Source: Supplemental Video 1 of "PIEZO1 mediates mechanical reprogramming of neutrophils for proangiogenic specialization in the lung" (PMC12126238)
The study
The authors film neutrophils in living, anaesthetised mice, compare their movement, shape, calcium signals and gene expression between tissues, and test whether mechanical sensing plays a part.

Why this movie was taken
It is part of the basic description of neutrophils in unperturbed, healthy tissues. Mice are Ly6G-tdTomato reporters, in which only neutrophils carry tdTomato (red); intravenous FITC-dextran marks the inside of blood vessels (green). Tissues are identified by a label in the frame: the first frame is lung and the last is meninges. The tissues appear to be shown one after another; which others are included, and their order, is not known from the two frames available. The methods give a single optical plane at least 15 µm below the tissue surface, one image every 5 s for 10 min. The printed clock reads 0:00:00 in the first frame and 0:09:55 in the last, and probably restarts for each tissue. No scale is given. Representative of five mice per organ.

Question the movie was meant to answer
How do neutrophils move, how long do they stay in view, and what shapes do they take in each tissue?

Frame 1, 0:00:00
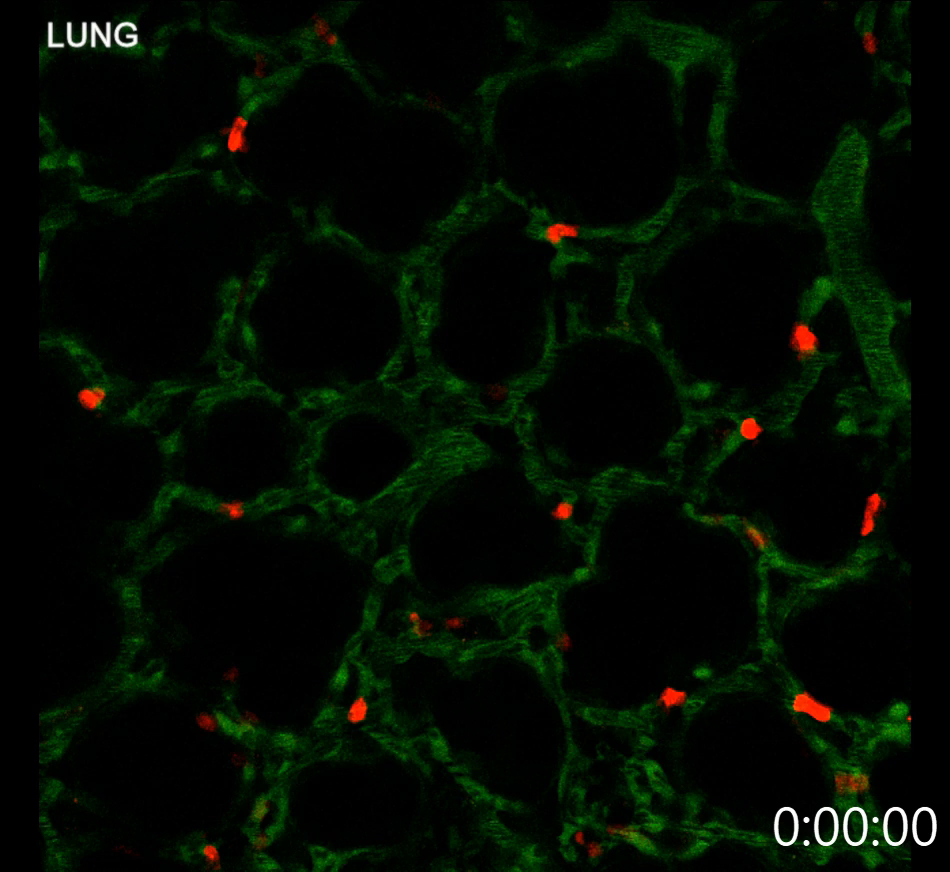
This is the gas-exchange surface of a healthy lung. FITC-dextran plasma fills the capillary mesh in the walls between alveoli; the rounded, unlabelled spaces are the air-filled alveoli, and a broader vessel, probably an arteriole or venule, runs along one side. Fine streaks within the wider channels are probably unlabelled blood cells passing during the scan, so blood appears to be flowing.

Ly6G-tdTomato marks the neutrophils. From other work, many lung capillary segments are narrower than a neutrophil, so the cell must deform to pass and often pauses; this helps give the lung a large marginated pool even without inflammation. The recording will test how long these cells stay, whether they crawl or are carried by flow, and what shapes they take, as a baseline for asking whether they sense confinement.

Already, some two dozen or more neutrophils are scattered singly along the septa, with no swarm and none clearly free in an airspace, which fits a resting lung. Some are compact and rounded; others are elongated along the septum, as expected of cells moulded by a narrow capillary, though active polarisation could look the same. Fainter ones probably lie partly outside the optical plane. A single frame cannot separate arrested cells from those in transit, and one banded cell near a septal junction may have been moving during the scan.

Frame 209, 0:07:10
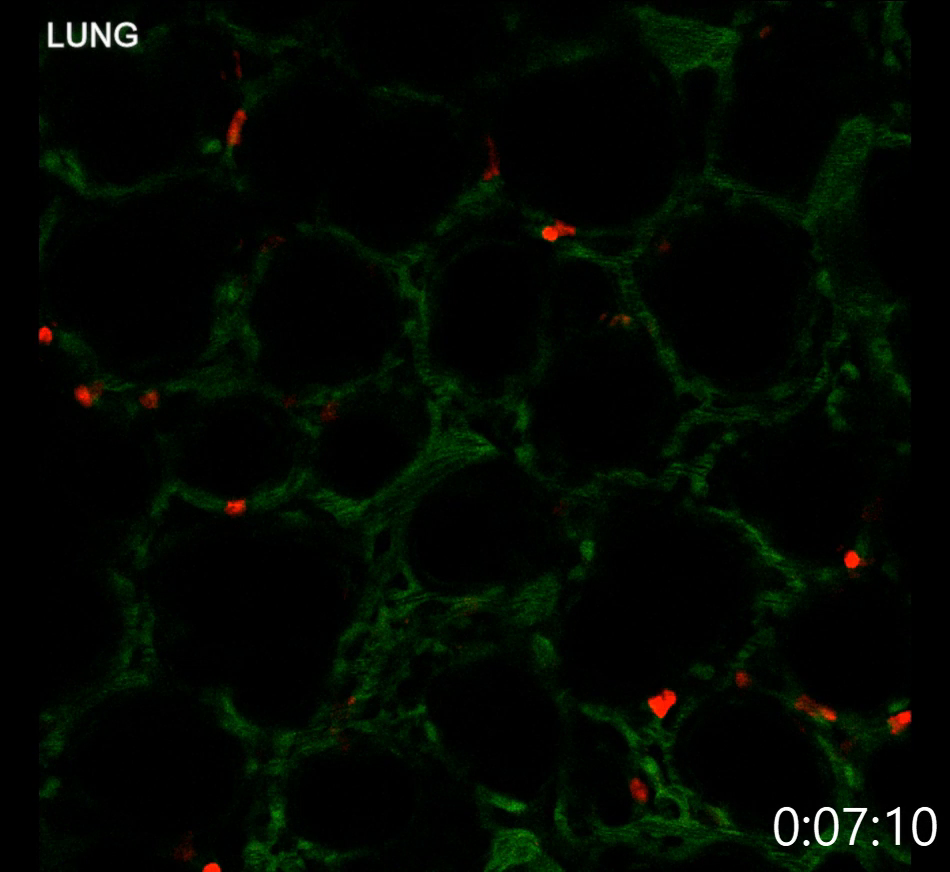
The resting lung is holding some neutrophils in place while many others pass within seconds. Two cells in the septa, one bordering an upper alveolus and one elongated low in the field, stay within about a cell length for seven minutes; another lodges beside the elongated one within the first minute and remains. A fourth, at a nearby septal junction, shifts between compact, elongated and lobed outlines for six and a half minutes, so retention does not mean a fixed shape. It then leaves between 6:30 and 6:40. A bent cell appears in a neighbouring capillary segment about a cell length or two away, and by 7:05 a compact cell occupies the junction. A departure followed by a new capture is the simplest reading, because the surrounding vessels look unchanged, though the same cell could have returned.

Roughly half of the bright cells that come into view last no more than about fifteen seconds, many only a single image. That is too fast for crawling and fits release into capillary flow. The broad vessel's changing profile shows the optical plane has shifted, so some losses and reappearances are probably cells leaving and re-entering focus.

The banded cell I thought might be moving stayed put until about 4:10, so it was probably retained. There is still no swarm.

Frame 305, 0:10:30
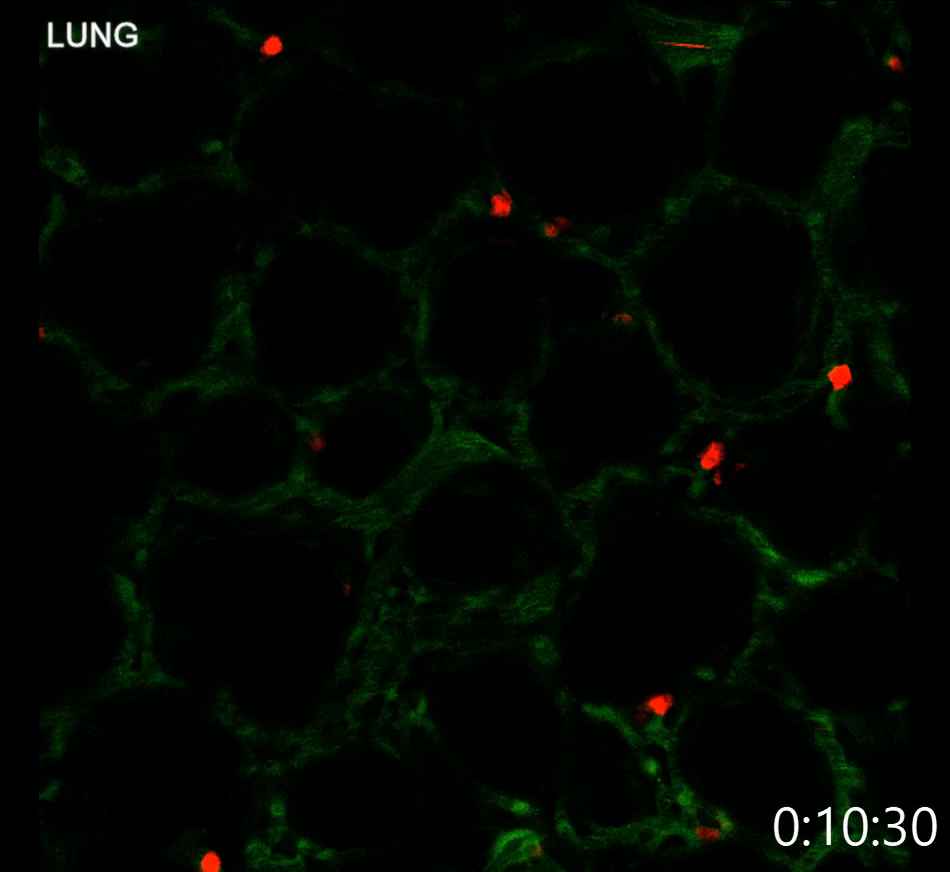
The lung is still retaining a few neutrophils while passing many others through. Only the upper-alveolus cell can be followed from the first image to 10:30, so at least one stays beyond ten minutes. Two low in the field also remain at 10:30, but they arrived at about 7:05 and 5:55. New arrivals also lodge: one in a septum on the far side of the lower alveoli stays from about 7:30 for almost three minutes, looking compact, then bilobed, then broken into pieces at 10:00, then whole again. That argues for a flexible cell straddling the optical plane or jolted during the scan, rather than dying.

Other cells move in steps. In the central capillary mesh a neutrophil appears at about 7:30, is drawn into a dumbbell at 7:45, pauses, then jumps about two cell lengths between successive images near 8:35 and is gone by 8:45. If it is one cell, it is squeezing and pausing through capillary segments rather than crawling steadily. A thin streak in a broad vessel at 10:30 is probably a neutrophil carried by flow. Another streak beside a septum at 8:20 ends in a rounded body, and a bilobed cell holds that spot at 8:25, so a carried cell probably arrested there during the scan. Small steps along the top septum could be crawling, but a second cell nearby makes identity uncertain. Fewer cells are in view now, though dimmer dextran suggests focus contributes.

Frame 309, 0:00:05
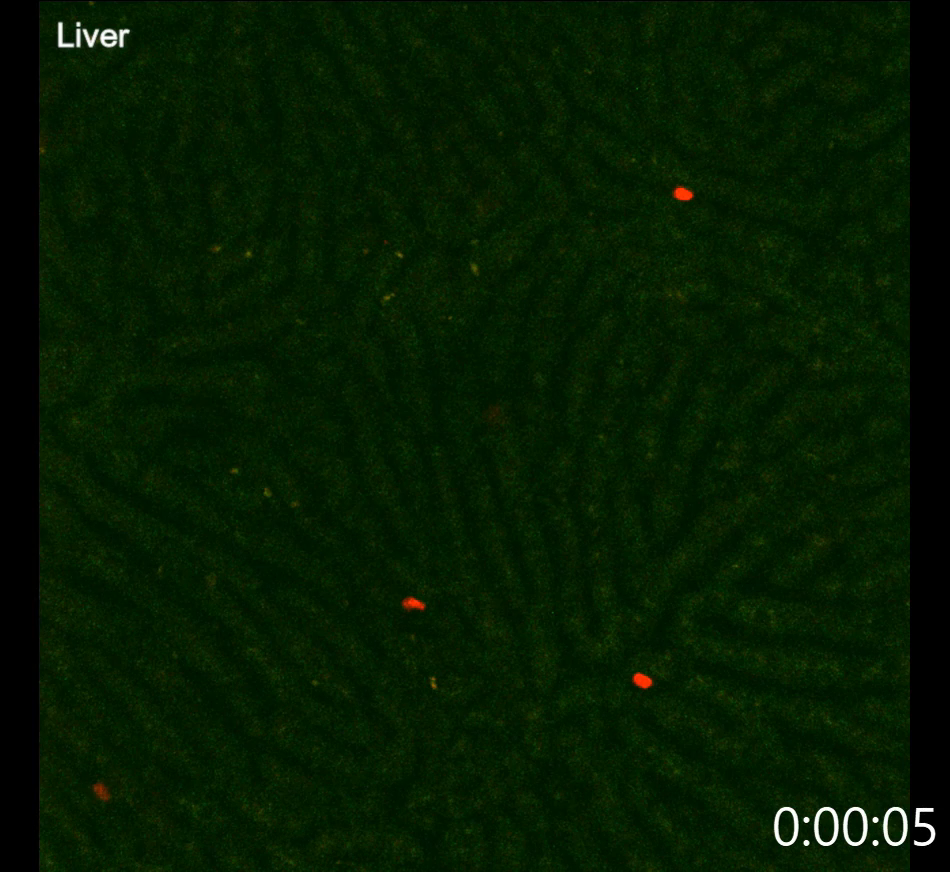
The movie now moves to a resting liver, where a few neutrophils sit in or beside narrow sinusoids while others pass through. The dim broad bands are probably autofluorescent hepatocyte plates, and the darker channels about one neutrophil wide the sinusoids. Dextran is not clearly visible in them, so flow has to be judged from the cells. The channels converge near the lowest bright neutrophil, suggesting a lobular vein or portal tract.

Three bright neutrophils hold position from 0:00:00 to 0:00:05. Over the same five seconds, a dimmer one above the convergence and another at the field's edge vanish, and a new one appears in the opposite lower corner. Such replacement is far too fast for crawling and fits carriage by blood, though focus shifts could contribute.

The held cells are compact ovals, one slightly tapered, without long protrusions. Fewer are in view than in the lung, which fits a smaller resting pool, but field size may differ. Five seconds cannot show true arrest. The stationary yellowish specks are probably lipofuscin-like granules, not neutrophils.

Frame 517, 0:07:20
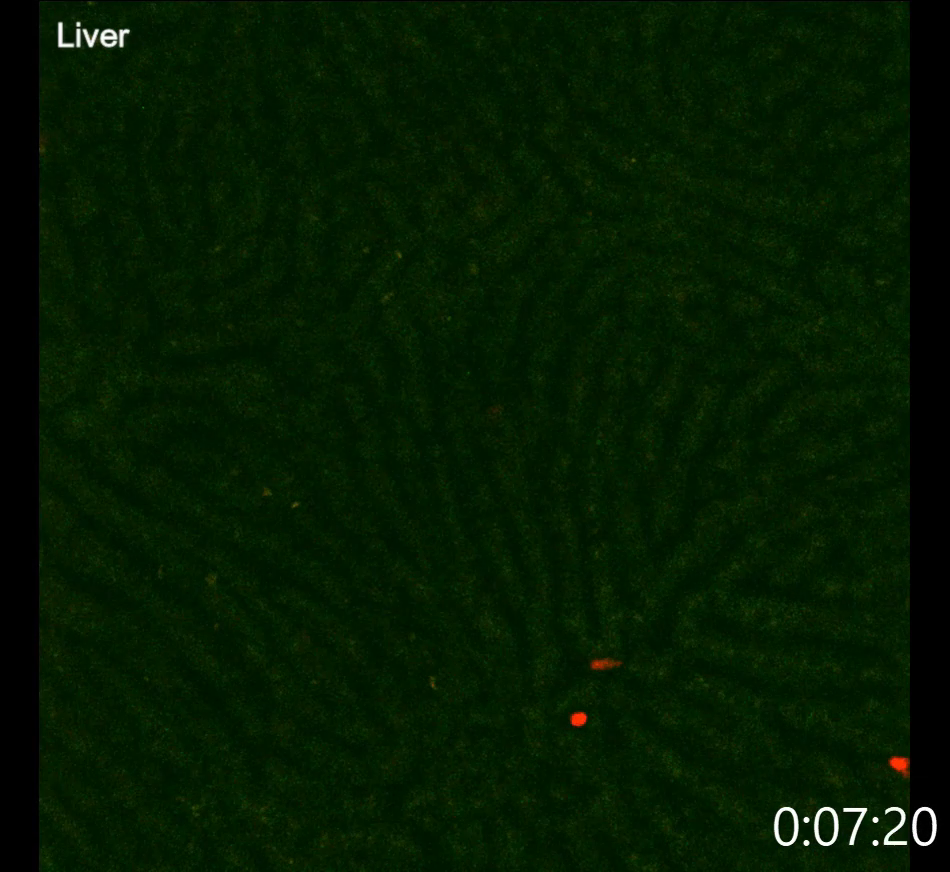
The resting liver is exchanging most of its neutrophils within seconds, while one adheres and slowly reshapes. The cell where the sinusoids converge can be followed without a break to 7:20. It is a plain oval for three minutes, then puts out a thin extension; its body narrows by 5:00, lies bent between two directions at 6:00, and by about 6:40 has straightened across the convergence, shifted by roughly one cell length. This looks like slow, polarised crawling by a firmly attached cell, though moulding by flow at the junction could help draw it out. Stationary autofluorescent specks argue against tissue drift, but its dimming suggests it is partly leaving the optical plane.

A neutrophil in the upper sinusoids advances about three cell lengths by 2:50, elongated along its path, steadily enough to be crawling. A cell about four cell lengths further on at 3:00 could be the same one released into flow, or another.

Most others are caught in a single image or are gone within about fifteen seconds, which is carriage by flow rather than crawling. In-plane numbers fluctuate between about two and eight without a trend or clustering.

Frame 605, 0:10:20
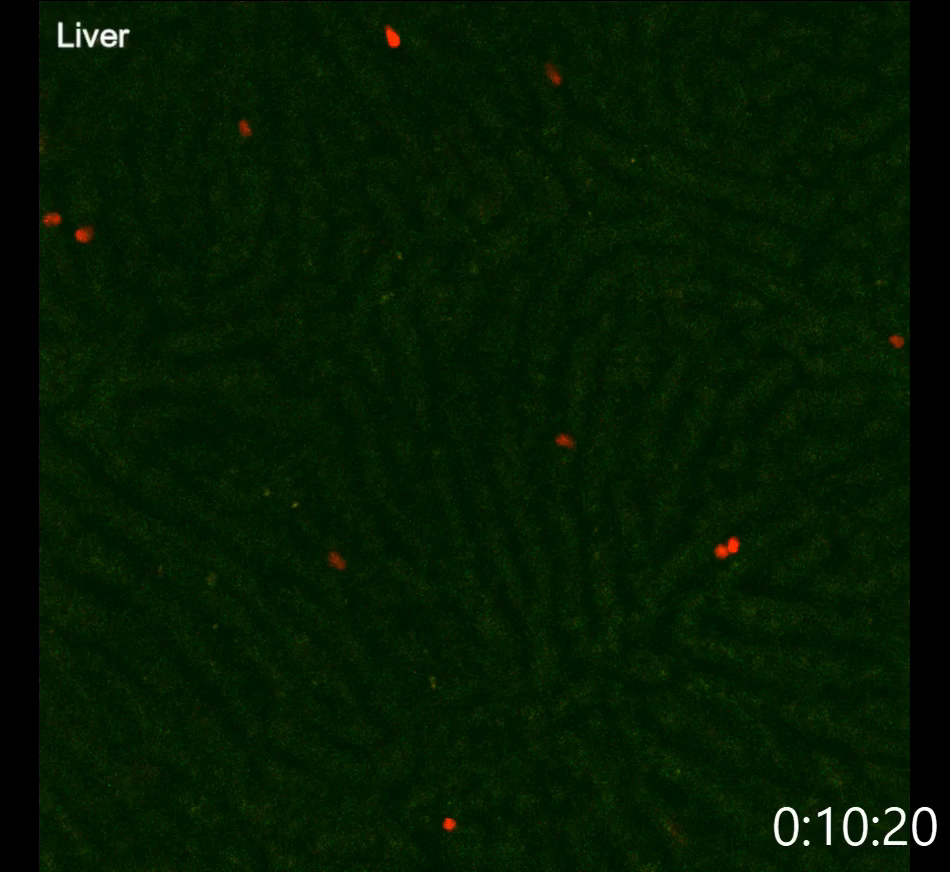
The resting liver is holding a few more neutrophils for a minute or two while exchanging most within seconds. In-plane numbers rise from three at 7:20 to about eleven at 10:20, dim cells included, but they are scattered and had already peaked near eight before three minutes, so this looks like fluctuation in passing cells, not recruitment to a focus. The unmoved autofluorescent specks argue against sideways drift.

The stretched neutrophil at the sinusoid convergence finally leaves after more than nine minutes. It holds its site to 9:10, tapering at one end, lies about a cell length away and more compact at 9:15, and is gone by 9:25. Detachment into flow is the likeliest reading, because its departure is much faster than its earlier reshaping. One low in the field stays compact and still from 8:40 to 10:20, probably adherent. A dim one left of centre advances about one cell length between 8:20 and 9:25, then stops, which fits slow crawling followed by arrest.

Others appear or vanish between successive images, probably by flow. Two touching cells appear on the right at 10:20; a single contact is not a swarm.

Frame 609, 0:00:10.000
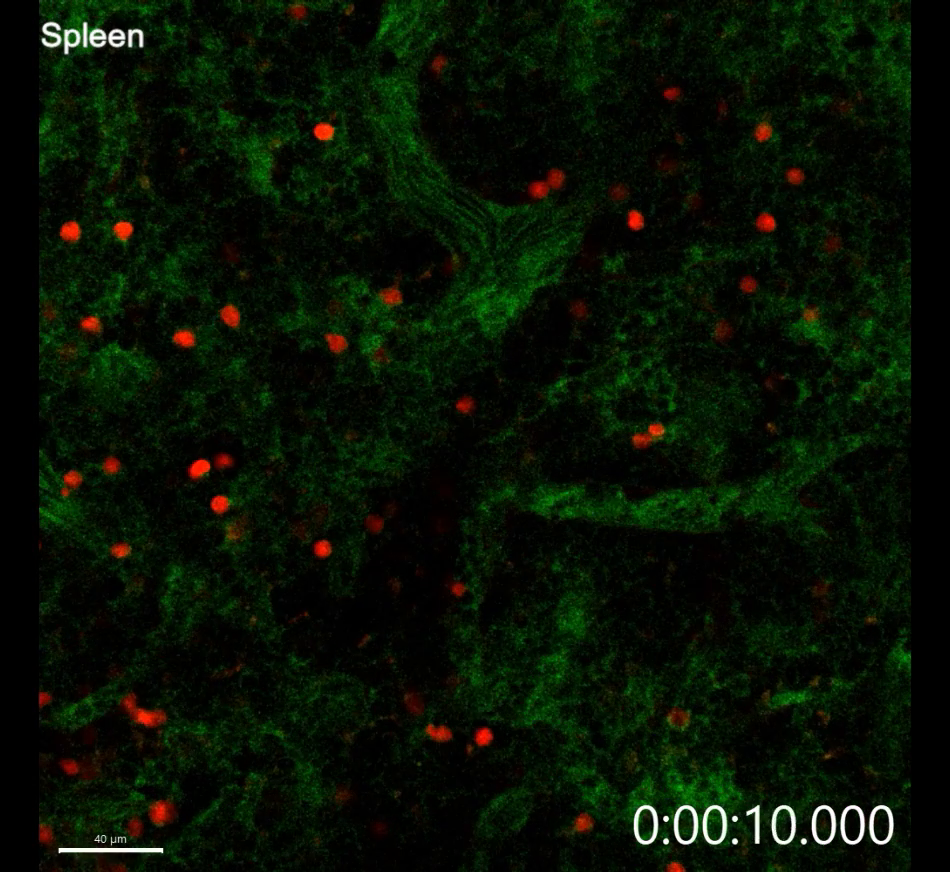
The movie now moves to a resting spleen, where most neutrophils barely move over ten seconds while blood runs past. This is probably red pulp: FITC-dextran forms both a diffuse mesh, as expected where blood percolates through open cords, and broad channels, probably venous sinuses or collecting veins. Fine streamlines meet at a branched vessel and shift between frames, so blood is probably flowing there.

About forty to fifty neutrophils lie mainly outside these channels, far more than in the liver view. They are mostly round and, by the scale bar, roughly 7–8 µm across, without the long drawn-out forms seen in lung septa. That fits loosely confined cells in the cords, though ten seconds cannot establish lasting retention.

Two cells to the right of the branched vessel appear to shift about 5 µm, one dimming, and a faint one appears above them. Crawling, carriage by slow percolation, replacement or leaving focus could each explain this. A few pairs touch, but there is no swarm.

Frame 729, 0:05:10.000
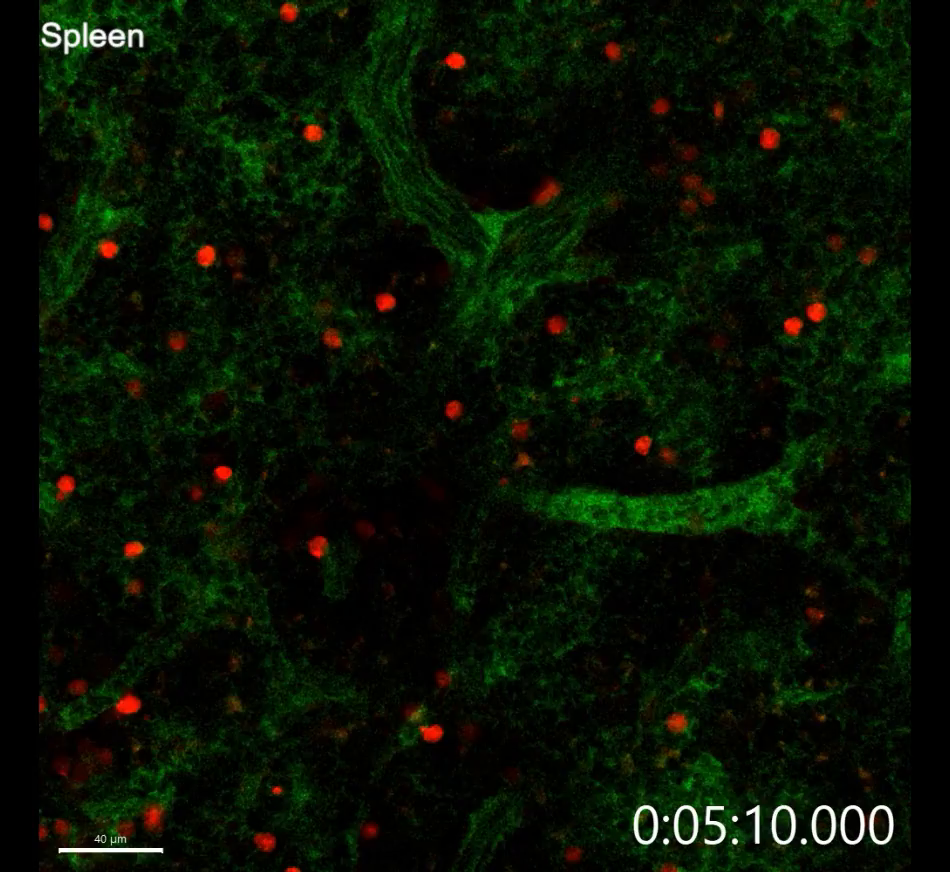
The resting spleen is holding many neutrophils in place for five minutes, far more than the liver did, while a mobile minority turns over. About twenty cells, including one at the centre and one left of the upper branched vessel, keep their sites apart from a shared shift of about 3 µm, which is tissue drift. A dim pair against that vessel's wall also stays. In other work, the mouse splenic red pulp holds a population of immature, static neutrophils (PMC7683517), which could account for part of this; Ly6G-tdTomato brightness here cannot separate maturation stages.

Motion is intermittent and of two kinds. One neutrophil on the left moves about 9 µm between 0:55 and 1:45, then stops, and another left of centre covers about 15 µm between 1:40 and 2:40 while dimming; both speeds fit crawling, the second probably out of the optical plane. By contrast, a cell right of the branched vessel sits still until 0:45, lies about 14 µm away at 0:55 and 22 µm further on at 1:00, then is gone. If it is one cell, that is too fast to crawl and fits being carried by blood percolating through the cords.

Arrivals can lodge too: two neighbours on the right persist from 1:45. Most cells remain round, consistent with loose confinement, and overall numbers look similar. Streamlines continue in the branched vessel, so retention is probably not due to stalled blood.

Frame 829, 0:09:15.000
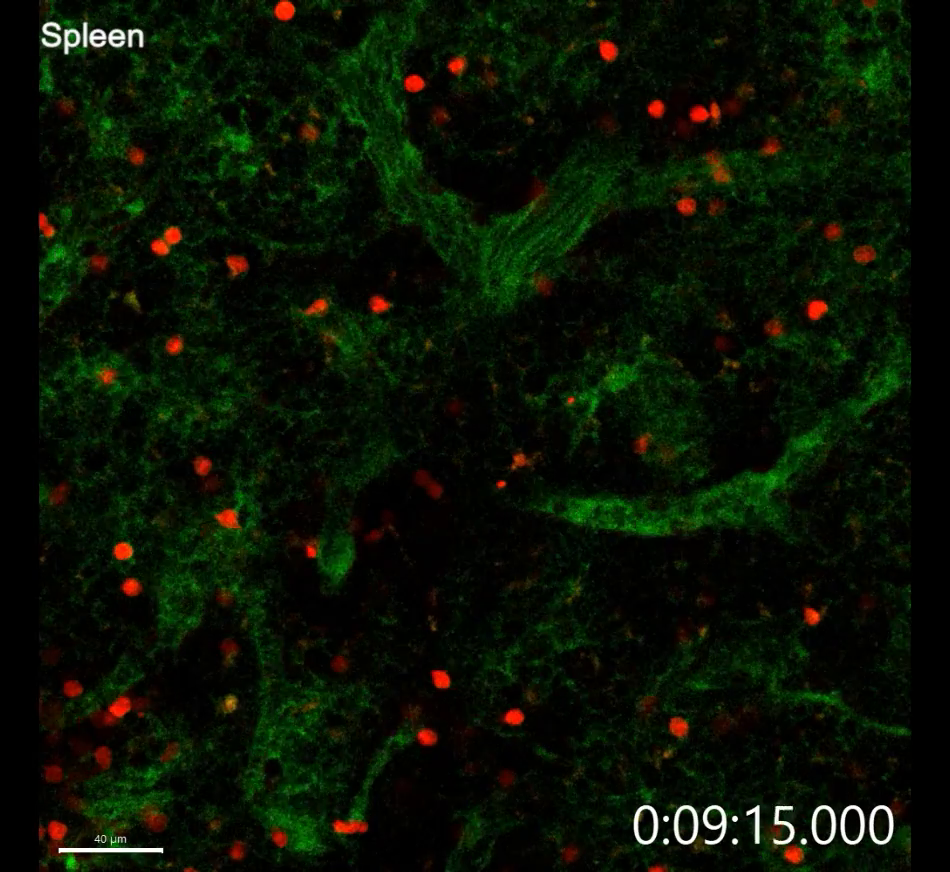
The resting spleen keeps much of its neutrophil population in place for another four minutes while new arrivals lodge. About two dozen cells hold their sites, including the neighbours at the left edge and one left of the branched vessel. The central cell I listed as retained dims where it sits. Vessel profiles change too, so it is probably slipping below the optical plane, and some arrivals may be cells coming into focus.

One neutrophil low in the field settles at its site by 6:30, after shifting about 8 µm in 45 seconds, and is still there at 9:15; another, at upper right, holds from 7:10. A third appears beside the branched vessel by 7:55, then edges about 7 µm along its wall in 80 seconds, consistent with crawling.

Shape varies more than I implied. A cell left of the branched vessel is drawn out from 7:55, probably polarised or squeezed, yet stays put. Two others at upper left come together and remain touching, without a swarm forming. Flow streamlines persist.

